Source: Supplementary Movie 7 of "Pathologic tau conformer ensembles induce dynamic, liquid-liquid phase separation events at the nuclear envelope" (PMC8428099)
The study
The authors add brain extracts containing misfolded tau, a protein that aggregates in some dementias, to cultured human reporter cells and follow what the cells' own fluorescent tau does.

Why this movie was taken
It is one of several live recordings of seeded cells; Movie 6 is the matching control given extract from aged non-transgenic mice. The cells are a HEK293-derived clone (4RD-YFP) stably expressing the four-repeat domain of human tau, with two disease mutations, fused to YFP. They received, with a lipid transfection reagent, brain extract from aged TgTauP301L mice with neurological signs. The methods say live imaging began 6 days after seeding, so 00:00 is not the moment of seeding. One greyscale panel, confocal; brightness is taken to be tau-YFP, the only fluorescent label described for these cells. Z-stacks were collected, but whether this is one plane or a projection is not stated. One frame every 10 min, 75 frames; the printed clock (h:min) runs from 00:00 to 12:20. Scale bar 10 µm.

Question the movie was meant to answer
How is tau-YFP distributed in and between seeded cells, and does that change over about 12 h?

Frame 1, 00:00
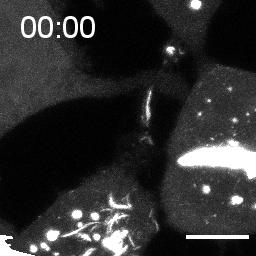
These HEK293-derived cells continually make a YFP-tagged tau repeat domain, the segment that normally binds microtubules and also forms the core of tau filaments. Until seeded, such reporters hold tau mostly soluble. In templated seeding, misfolded tau from outside gives this soluble pool a surface to fold onto, and filaments then grow, break and offer new ends. The lipid reagent helped the mouse extract into the cells, so its entry here says little about natural uptake. The recording asks where the converted tau goes over 12 h, within cells and between them.

Six days on, aggregation is well established but differs from cell to cell. The cell at right has packed tau-YFP into a saturated inclusion more than 12 µm long, with scattered small foci around it, yet keeps a dim soluble pool that could still feed growth. The lower cell holds rounded foci, curved fibre-like bundles and a dense clump, so one reporter takes several forms even within one cell; another saturated mass at its outer flank is cut off by the frame, so its owner is unclear. An upper neighbour carries one round inclusion, while the upper-left cell shows only diffuse tau in view, with a faint band of it reaching toward the right-hand cell. A tau-positive thread about 5 µm long, with fainter fragments, lies below this band, and a compact focus lies above it, a few micrometres from the upper neighbour. They may sit in a thin process, on a membrane or in debris; one frame cannot show whether either is passing between cells.

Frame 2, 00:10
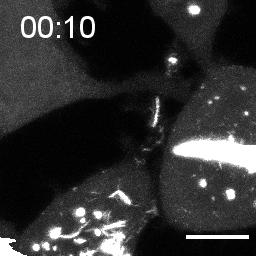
The right-hand cell is turning its contents rather than visibly making more aggregate. Its large inclusion tilts and its tip shifts nearly 2 µm, while most foci on one side move one way and those on the other move roughly the opposite way. Such coordinated motion fits rotation of the cell or its interior, probably driven by the cytoskeleton, better than independent diffusion or transport of each focus. A short spur now projects from the inclusion, but rotation could simply have brought it into focus.

In the lower cell, several round foci nearly keep their arrangement while the fibres beside them bend and reorient, suggesting that the bundles are flexible and not locked into one solid mass. The thread between cells moves about 1–2 µm with little change in length, and the fainter fragments near it rearrange. It is therefore mobile, but whether it lies in a moving process or drifts outside the cells remains unclear; no transfer into either neighbour is visible.

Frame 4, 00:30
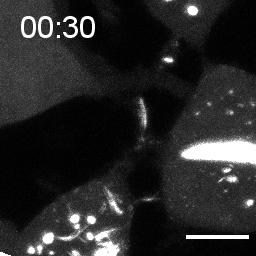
The lower cell is drawing back from its right-hand neighbour, and a tau-positive strand about 4 µm long now bridges the widening gap. The strand lines up with a short streak at the lower cell's edge at 00:10 and reaches the neighbour by 00:20. It probably lies in a retraction fibre or other thin process left between the cells. Its ends meet both borders, but no cargo is seen crossing, so contact is shown and transfer is not.

The earlier free-looking thread moves about 2 µm away from the right-hand cell at nearly constant length. Faint diffuse tau and fragments line up from the lower cell toward it, favouring a thin cell process over loose debris.

The right-hand cell has reversed its earlier turn: foci above the inclusion now move toward the gap and sink, while those below move away from it. Rotation that switches direction within 10–20 min fits fluctuating cytoskeletal forces better than steady drift. The loss of the spur fits movement out of focus better than growth. In the lower cell, the kinked bundle straightens while nearby round foci keep their arrangement, again showing flexible filaments.

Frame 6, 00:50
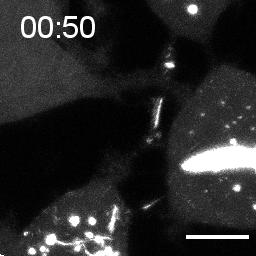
The right-hand cell keeps rotating its contents in one direction: the inclusion's tip sinks nearly 2 µm, foci above it slide toward the lower cell, and those below shift the opposite way. The bright focus now against the inclusion's upper side was probably carried in by this rotation, because a bump farther along that side preceded it; it need not have budded off.

The thread between cells reverses its earlier drift, moving 2–3 µm toward the right-hand cell and tilting at nearly constant length. The faint fragments move with it, supporting a shared, swaying process over directed delivery; it makes no visible contact with that cell.

The lower strand keeps its roughly 4 µm length as the gap widens. It still reaches the right-hand border, but its other end no longer clearly meets the lower cell, and no uptake is visible.

In the lower cell, a straight bundle swings about 40° while two round foci beside it barely move. A longer fibre now runs up to neighbouring foci, though overlap could mimic joining.

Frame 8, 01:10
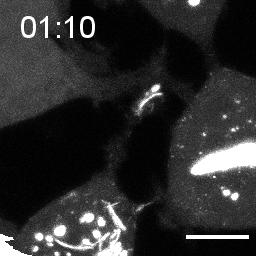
The cells are reshaping the thin process between them, and its tau bends with it. The roughly 5 µm thread hooks at its upper end, then curves along the edge of a dark gap. The compact focus, until now near the upper neighbour, moves 3–4 µm past the diffuse band to lie beside the thread, so tau shifts toward the lower cell. Faint diffuse tau now surrounds both and runs from the lower cell toward its upper neighbours, strengthening the case for cytoplasm over loose debris. Alignment is shown; fusion or transfer is not.

The lower cell spreads back by about 1 µm and meets the other strand again, whose far end no longer clearly reaches the right-hand cell. That strand probably belongs to the lower cell. Inside, the straight bundle keeps swinging and shows fine prongs, probably splayed filaments; its apparent lengthening could be growth or tilt into the focal plane.

In the right-hand cell, the inclusion tip withdraws just over 1 µm from the border and foci above it sink. Two foci below now shift toward the lower cell and close together, so rigid rotation no longer explains all the movement.

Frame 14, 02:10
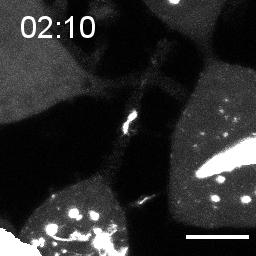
The process between the cells gathers its tau and then draws it out again. By 01:20 the compact focus and curved thread overlap; from 01:30 to 02:00 they form a clump 2–3 µm across inside a faint tau-filled swelling. By 02:10 they form a thicker, two-lobed rod about 4.6 µm long, displaced toward the lower cell. The thread may have folded or turned end-on before the process stretched; joining with the focus is possible but unproven. From 01:20 faint tau also runs on to the upper neighbour, and by 02:10 it can be followed without a gap from the lower cell, through the rod, to that neighbour. The process thus appears to span these two cells, as a tunnelling nanotube would, though two overlapping processes could look alike. Neither cell body takes up the rod.

In the right-hand cell, two foci circle each other and separate to about 3 µm. One touches the inclusion at 01:50, then reappears beside it, so contact did not produce lasting fusion. The inclusion tilts further while foci below move independently of it.

The lower cell loses its straight bundle from view as the nearby clump broadens, probably through folding, clustering or movement out of focus. As its border draws back, the other strand no longer clearly meets either cell.

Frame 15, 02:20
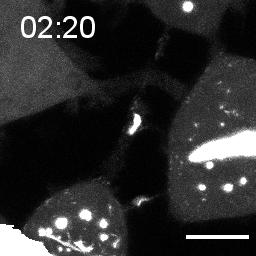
The right-hand cell reverses its internal rotation. Its inclusion swings back about 10°, lifting the tip nearly 3 µm, while foci below move toward the lower cell and those above mainly shift upward. The cell body also shifts upward by about 1 µm, so whole-cell movement explains only part of this. The focus beside the inclusion travels with it without merging; another enters from the cell's far side, carried in rather than newly formed.

In the lower cell, the dense clump gives way to separate round foci, a curled fibre and a long straight bundle. This fits turning or refocusing of overlapping aggregates better than the break-up of one fused mass, though some loosening is possible.

Between cells, the two-lobed rod becomes one curved body about 3.5 µm long, so fusion remains unproven. The lower strand kinks, and faint tails now run toward both cells, suggesting that its process persisted when contact was unclear at 02:10. Neither cell visibly takes up this tau.

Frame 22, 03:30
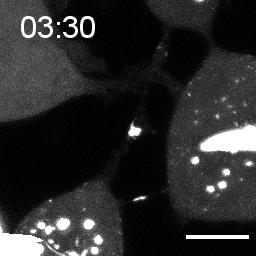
The process between the cells again gathers its tau: the curved body shortens by 02:40, and from 03:00 it stays a compact clump about 2 µm across, nearly in place. Folding or turning end-on could produce this as readily as fusion. Faint diffuse tau can be followed, at times almost continuously, from the lower cell past the clump toward the upper neighbour. This strengthens its placement in a thin process joining them, though continuous cytoplasm is unproven and the clump enters neither cell.

In the right-hand cell, a focus overlaps the inclusion tip at 02:30 and 03:00, separates each time, and ends fully clear of it. Repeated contact without lasting fusion suggests separate bodies that overlap or touch loosely. The three lower foci draw together as another enters from the far side, so the interior is not rotating rigidly.

The lower cell's round foci turn about 20° as a nearly fixed group, probably by rotation of the cell or its interior. The saturated mass at its outer flank slides further in, to 8–9 µm within view at 03:00, so a second very large inclusion lies here, in this cell or a neighbour. The other strand straightens, its bright part now about 2 µm, with faint tails toward both cells but no visible delivery.

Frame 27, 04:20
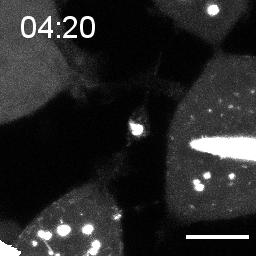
The lower cell probably reels in the tau-bearing process at its side. The roughly 2 µm bright strand leaves the middle of the gap and moves about 3 µm to that cell's border within 10 min. It then stays there, turning and changing shape, and ends at or just inside the edge. A faint tail still runs toward the right-hand cell. This supports the strand belonging to the lower cell, so its return looks more like retraction than delivery from a neighbour, although a membrane-attached position remains possible.

The clump between the cells stays compact, at the base of a faint, tapering tau-filled swelling. Diffuse tau extends almost continuously to the upper neighbour around 03:40–03:50, then thins, while the clump itself does not travel along it. That neighbour shifts inward, carrying its round inclusion back into view.

In the right-hand cell, the focus at the inclusion tip touches and separates again, then disappears from view by 04:20; merging, overlap or loss of focus could explain this. The lower foci cluster, two overlapping without proven fusion.

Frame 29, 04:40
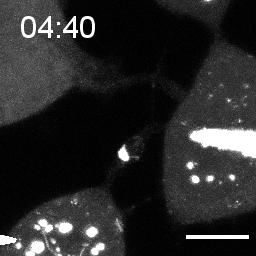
The lower cell appears to be retracting its tau-bearing process: the clump between cells travels about 4.5 µm toward it in two steady steps of just over 2 µm per 10 min. The faint swelling now trails behind the clump, and diffuse tau still links it to the lower cell. Behind the swelling the process now bends against the right-hand cell's border before running on faintly upward, so it is being pulled sideways or has attached there. This suggests cargo drawn in by shortening, though transport inside the process is possible; the clump has not entered. A fine spur nearly 2 µm long projects from it by 04:40, perhaps a filament splaying out or turning into focus.

At that cell's border, the earlier retracted tau draws out into a streak but stays at the edge. Its larger foci rise on one side and sink slightly on the other, so rotation probably carried in the newly visible large focus.

In the right-hand cell, the two overlapping foci separate to over 2 µm, ruling out lasting fusion.

The faint band from the upper-left cell to the right-hand cell persists, slightly weaker than at 04:20, suggesting overlapping or touching processes; no bright aggregate is seen crossing.

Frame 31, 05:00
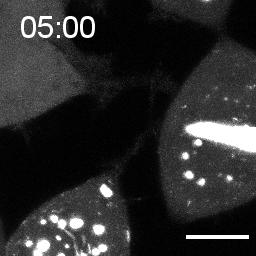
The lower cell now takes the clump into its own outline. The clump moves about 2 µm toward it by 04:50, then about 4.5 µm in the next 10 min, ending 1–2 µm inside the border as a compact body, its spur no longer visible. The tau that began as a thread and a focus near the upper neighbour has thus moved up to 23 µm, net, toward the lower cell in about 5 h. The cell body advances to meet it, probably spreading into the process base. The process still reaches toward the right-hand cell but can no longer be followed to the upper neighbour, so its release there may have let it recoil; cytoplasmic flow or motor-driven movement may also contribute. In a companion recording (Supplementary Movie 4), a similar tau-filled swelling enters a cell along what the authors call a tunnelling nanotube-like extension. That makes transfer plausible here, but which cell supplied the clump is not seen. If the image is a projection, the clump could still lie above the cell.

The lower cell's larger foci shift about 1–2 µm with the advance, largely keeping their arrangement, and the clump has not joined them. The saturated mass at its outer flank leaves view.

In the right-hand cell, a bump beneath the inclusion at 04:50 becomes a separate focus by 05:00. Uncovering of a hidden focus explains this as well as budding, since the inclusion also lifts and the nearby foci shift.

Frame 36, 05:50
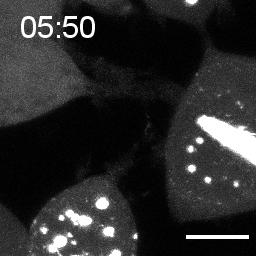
The lower cell keeps the clump it took in. Over 50 min the clump rounds to about 2 µm and settles some 4 µm below the cell's apex, still separate from the older foci. Its deeper, stable position favours a cytoplasmic location over one on the surface, though a projection would leave some doubt. The faint process it left still reaches upward, with fine beads of tau, so the process did not simply collapse behind it.

After 05:30 this cell also pulls in its left side by about 4 µm, probably by contraction or loss of adhesion, and a dim neighbour with only diffuse tau in view occupies the space. The lower cell's foci crowd into a chain and most of the curved fibre leaves view, so crowding need not mean fusion.

In the right-hand cell, the inclusion first levels by about 7°, then tilts about 25° back in its former direction, beyond where it began. The focus beneath it vanishes at 05:10 and reappears at 05:20, favouring concealment over budding. Hooked spurs briefly project from the inclusion's flank, suggesting loose filaments at its surface that turning exposes and hides.

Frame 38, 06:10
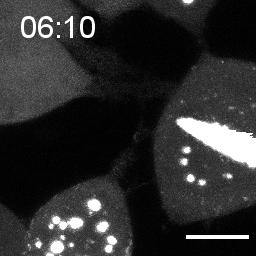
The right-hand cell spreads toward the gap while its contents circulate. Its border advances nearly 2 µm and the inclusion tip just over 3 µm, so the inclusion also slides within the cell, bringing more of its thicker part into view without proving growth. Relative to the cell, the foci nearest the border move away from the tip, while the farthest moves back toward the inclusion, forming one circuit that probably reflects cytoskeletal flow or rotation. Two foci overlap at 06:00 but separate again, ruling out lasting fusion.

The lower cell's foci also turn, sinking on the left and rising on the right. Its crowded chain loosens into distinct foci, confirming that crowding had not fused them. The ingested clump moves with its surroundings and remains separate.

The beads in the faint process move 2–3 µm toward the lower cell, fitting continued retraction or inward flow. A finer tau-positive strand, about 4 µm long, now reaches from that cell's side toward its neighbour, without visible cargo transfer.

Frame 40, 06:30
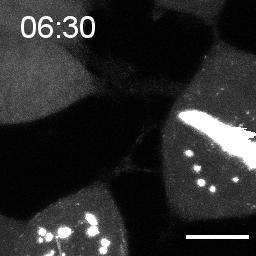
The lower cell brings the tau clump it took in against one of its older inclusions. Their centres close from about 3.7 to 1.9 µm as the clump changes from round to a rod about 2 µm long. Turning from an end-on view explains the shape change as well as remodelling, and it would make the earlier rounding partly a matter of orientation. Contact or overlap is new for this clump, but both outlines remain distinct, so fusion is not shown. A straight fibre about 3 µm long appears below another inclusion, probably turned into focus rather than newly grown.

This cell briefly spreads into the process base, then withdraws by about 2 µm, leaving a dim link. The fine strand shifts upward and now appears to branch from that process, ending close to the right-hand cell without visible cargo transfer.

The right-hand cell reverses its advance, drawing its border back about 1.4 µm. Most lower foci move with it, but the inclusion tip hardly retreats, so the two are only loosely coupled.

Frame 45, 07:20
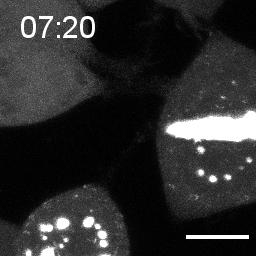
The right-hand cell turns its contents mainly after 07:00: the inclusion tip sinks about 3 µm from its 06:30 position and the body swings to nearly level, while the foci below sweep away from the gap and up the far side. This is one coherent circuit. The foci form an arc, so they may ride around a turning nucleus, though no nuclear label tests this. The two nearest the border close to about 1.4 µm, then separate to over 3 µm, again without lasting fusion.

In the lower cell, the ingested clump and its older neighbour share one outline at 06:40–06:50. By 07:00 separate bodies lie there, so overlap or loose contact is likelier than fusion, but which is the clump is no longer clear. The straight fibre persists to 07:10, then leaves view; small foci already lay beside it, so they need not be its fragments.

This cell's pointed apex rounds off and its link to the process fades, probably through withdrawal or thinning. Beads left near the right-hand cell show no visible uptake. The upper-left cell remains diffuse.

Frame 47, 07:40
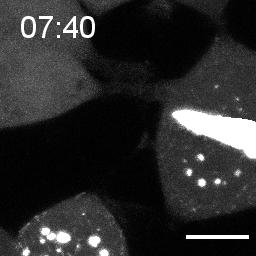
The right-hand cell again reverses its internal circulation. Its inclusion swings about 20° back, with the tip rising about 2.4 µm, mostly in the first 10 min. Four lower foci move roughly 2–3 µm back toward the gap while those above shift mainly away from it. The four nearly keep their arc, as expected if they ride around a shared structure such as the nucleus. However, the focus nearest the inclusion moves away from it, so the interior is not turning rigidly. A dim focus closes to about 1 µm from one of the four without merging.

The lower cell retracts by about 1.4 µm, carrying its foci down 2–3 µm and some out of view. One two-lobed body opens into two touching foci, so these had not fused.

The process remnant persists as a faint, curved wisp about 1–2 µm outside the right-hand cell, without visible uptake. Above it, diffuse tau spans the gap between the upper-left and right-hand cells more clearly, suggesting processes that meet or overlap, but no aggregate crosses.

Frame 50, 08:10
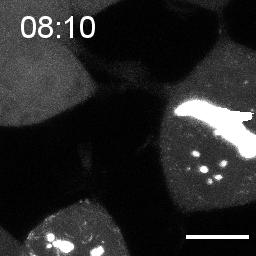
The right-hand cell keeps circulating its smaller foci in the same direction, while its inclusion first levels by about 6° at 07:50, then steepens past its 07:40 tilt by 08:10. Foci above it travel nearly 5 µm away from the gap, while the lower group turns the opposite way and tightens. The inclusion does not simply ride with the foci, so the interior turns as loosely coupled parts. The side arm it seems to gain at 08:10 is flat and stepped along the image rows, as on the saturated mass seen earlier beside the lower cell; this is probably saturation streaking, not a branch. Two lower foci come within about 1.5 µm and seem to circle each other without merging. One focus moves into the space the arc had enclosed, so the foci need not ride around a nucleus. They could lie inside one: in a companion recording of a seeded clone (Supplementary Movie 10), similar round foci sit within nuclei outlined by tau. Diffuse tau outlines no nucleus here.

The lower cell retracts another 1 µm or so. Its chained foci share an elongated outline, but earlier separations argue against assuming fusion. Fine curled threads, perhaps filaments, appear nearby. A faint tau-filled patch reappears beyond its apex, probably a thin process moving into focus. The diffuse link between the upper cells thins, with no aggregate crossing.

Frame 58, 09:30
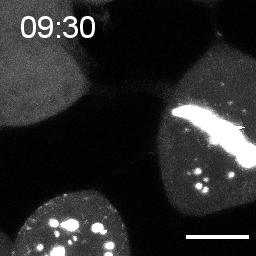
The lower cell reverses its retraction: from 08:20 to 08:50 it advances about 1.5 µm and its apex broadens into a dome. Its foci rise 2–4 µm and others re-enter view, so the larger number of bodies reflects movement, not new aggregation. The curled threads are lost among rounded foci; turning or defocus is as likely as remodelling.

The right-hand cell rocks its inclusion to a shallower angle by 08:50–09:00, then steeply back by 09:20, a swing of about 10° each way. Its outline keeps much the same width as it rocks, so this is reorientation and not visible growth. Two lower foci overlap at 08:20 and separate by 08:40. The group then rearranges, so the interior is not turning rigidly.

A fine, faint strand now runs between these two cells, and the right-hand border briefly points toward it, probably under tension. The diffuse patch above withdraws to the upper-left cell's edge, leaving a dim link. No aggregate visibly crosses either one.

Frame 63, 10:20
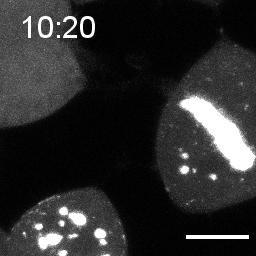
The right-hand and lower cells both turn their contents in the same rotational sense. In the right-hand cell, the inclusion steepens by more than 10°, mostly between 09:40 and 09:50, while foci below drift toward the gap and those above move away from it. The underside bump and the spur go out of view, which fits turning better than shedding. Two lower foci touch by 09:40 and share one rounded outline from 10:00, the most persistent joining so far. Fusion is possible, but stacking in depth is not excluded, and a small focus beside them at 10:20 could be one re-emerging.

The lower cell's foci turn about 20–30° as a nearly fixed group: those on the left rise about 3 µm and those on the right sink. Another body comes into view against a large one, probably carried there.

The fine strand between these cells is barely traceable, and faint projections from the upper-left cell come and go. That cell's tau remains diffuse, with no aggregate visibly entering it.

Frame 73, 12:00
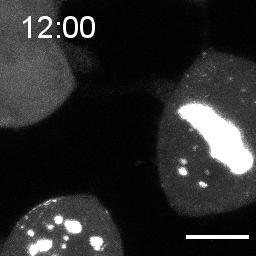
The right-hand cell rocks and rolls its inclusion in place. The body becomes slightly shallower by 10:40, steepens by about 15° by 11:20, then tips back about 10° by 12:00. It now fits almost wholly within view and stays about 14 µm long; its underside bump reappears within 20 min and persists, making it look thicker, which exposure by turning fits better than growth. Two lower foci separate to over 3 µm, then close to about 1.6 µm. The focus formed by the 10:00 joining keeps one compact outline, with nearly the combined area of the pair, through two hours of turning while its small neighbour moves away. Fusion is now likelier than stacking, though unproven.

After 11:40, this cell's upper apex retracts 2–3 µm, probably through weaker adhesion or contraction, bringing a bead on its trailing thread to the border. The bead probably belonged to that cell's own process.

The lower cell retreats by about 1 µm, with fluctuations, carrying its foci as a group. Two share an outline at 10:40–10:50, then separate. Fine tau streaks persist along its edge, perhaps near the cortex or membrane.

A faint diffuse link joins the upper-left and right-hand cells, and a short streak lies in the lower gap. No aggregate visibly crosses, and the upper-left cell remains diffuse.

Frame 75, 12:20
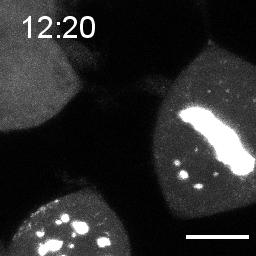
All three main cells spread slightly, partly undoing the right-hand cell's earlier retraction. That cell re-extends its upper apex by about 1.5 µm along the faint thread, with the bead still at its tip, supporting the bead's place in the cell's own process. Its inclusion looks thinner as the underside bump flattens, so the earlier thickening was probably orientation rather than growth. The lower focus and its small neighbour separate to about 2 µm without merging.

The lower cell shifts just over 1 µm toward the right-hand cell, carrying its foci as a group, and its dome sharpens to an apex beneath a reappearing faint wisp. Cortical streaks persist along its far edge. The short streak in the gap leaves view without visible uptake.

Over 12 h, cells repeatedly rearranged existing aggregates, and one clump moved along a thin process into the lower cell. The upper-left cell remains diffuse, and its tau signal is about 30% brighter than at 00:00 while the other two cells' diffuse signal shows no such steady rise. It may be accumulating soluble tau, or presenting a thicker part to the focal plane. Conversion of this neighbour was not seen, though small seeds could escape detection.

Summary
These HEK293-derived cells continually make a YFP-tagged tau repeat domain, which misfolded tau can recruit onto growing aggregates. At 00:00, days after seeding, the lower cell holds round foci, fibres and a clump. The right-hand cell carries a saturated inclusion over 12 µm long plus foci, an upper neighbour has one round inclusion, and the upper-left cell shows only diffuse tau.

Over 12 h the cells mainly rearranged existing aggregates. The right-hand cell repeatedly turned its contents and reversed direction (00:10–00:30, 02:20, 07:20–07:40), probably through its cytoskeleton. Its foci repeatedly touched and parted, but one pair joined at 10:00 and stayed joined to 12:20.

The clearest movement between cells took 5 h. A thread, and a focus first seen near the upper neighbour, gathered into one clump in a thin process that by 02:10 appeared to span from that neighbour to the lower cell. The link to the upper neighbour was lost from view by 04:50, and the clump lay within the lower cell's outline by 05:00, up to 23 µm from where its focus began. The upper-left cell stayed diffuse to 12:20 but brightened by about 30%.

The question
The movie answers it partly. Within cells the answer is clear: tau-YFP is diffuse in one cell and coexists with foci, fibres or a large inclusion in others, and these structures move and reorient (00:00, 02:10, 07:40, 12:20). Lasting growth or new aggregation is not shown; once almost wholly in view (10:30–12:20), the large inclusion stays about 14 µm long.

Between cells, tau moves along a thin process and one clump enters the lower cell's outline (04:20–05:00). Supplementary Movie 4 shows a similar tau-filled swelling entering a cell along what the authors call a tunnelling nanotube-like extension, and tau fibrils travel through such nanotubes between neurons (PMC5096005). Transfer is therefore plausible, but the donor is unresolved: the clump may be the lower cell's own tau returning. In the control, Movie 6, tau stays diffuse without bright inclusions, which supports an effect of seeding but, as one field, does not quantify it.

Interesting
1. Rounded foci usually touch and separate (02:30–04:40, 06:00–07:20), yet one pair shares an outline for over 2 h from 10:00, with nearly their combined area. In a seeded clone (Supplementary Movie 10), round foci inside nuclei merge within 30 min. The foci may be slow, sticky droplets that sometimes fuse, rather than solids. Low to moderate confidence, since overlap in depth can mimic contact. Test with a nuclear marker, FRAP and fast, unsaturated z-stacks.

2. The lower cell shows many fibres at 00:00–02:10 but mostly round foci, with fine cortical streaks, at 07:40–12:20. Filaments may bundle, break or move to the cortex, although rotation out of focus could explain this. Low confidence. Test with full-volume imaging, a membrane marker and correlative electron microscopy.

3. The clump's fastest step is about 4.7 µm in 10 min, roughly 0.5 µm/min, against a mean of 2.8 µm/min for tau fibrils in neuronal nanotubes (PMC5096005). It comes just after the link to the upper neighbour is lost. Release and recoil, flow or intermittent pulling could carry large aggregates toward cell bodies. Moderate confidence in the movement, low in the mechanism. Test with second-scale imaging, differently labelled neighbours to identify the process's owner, and acute actomyosin, microtubule or dynein inhibition.

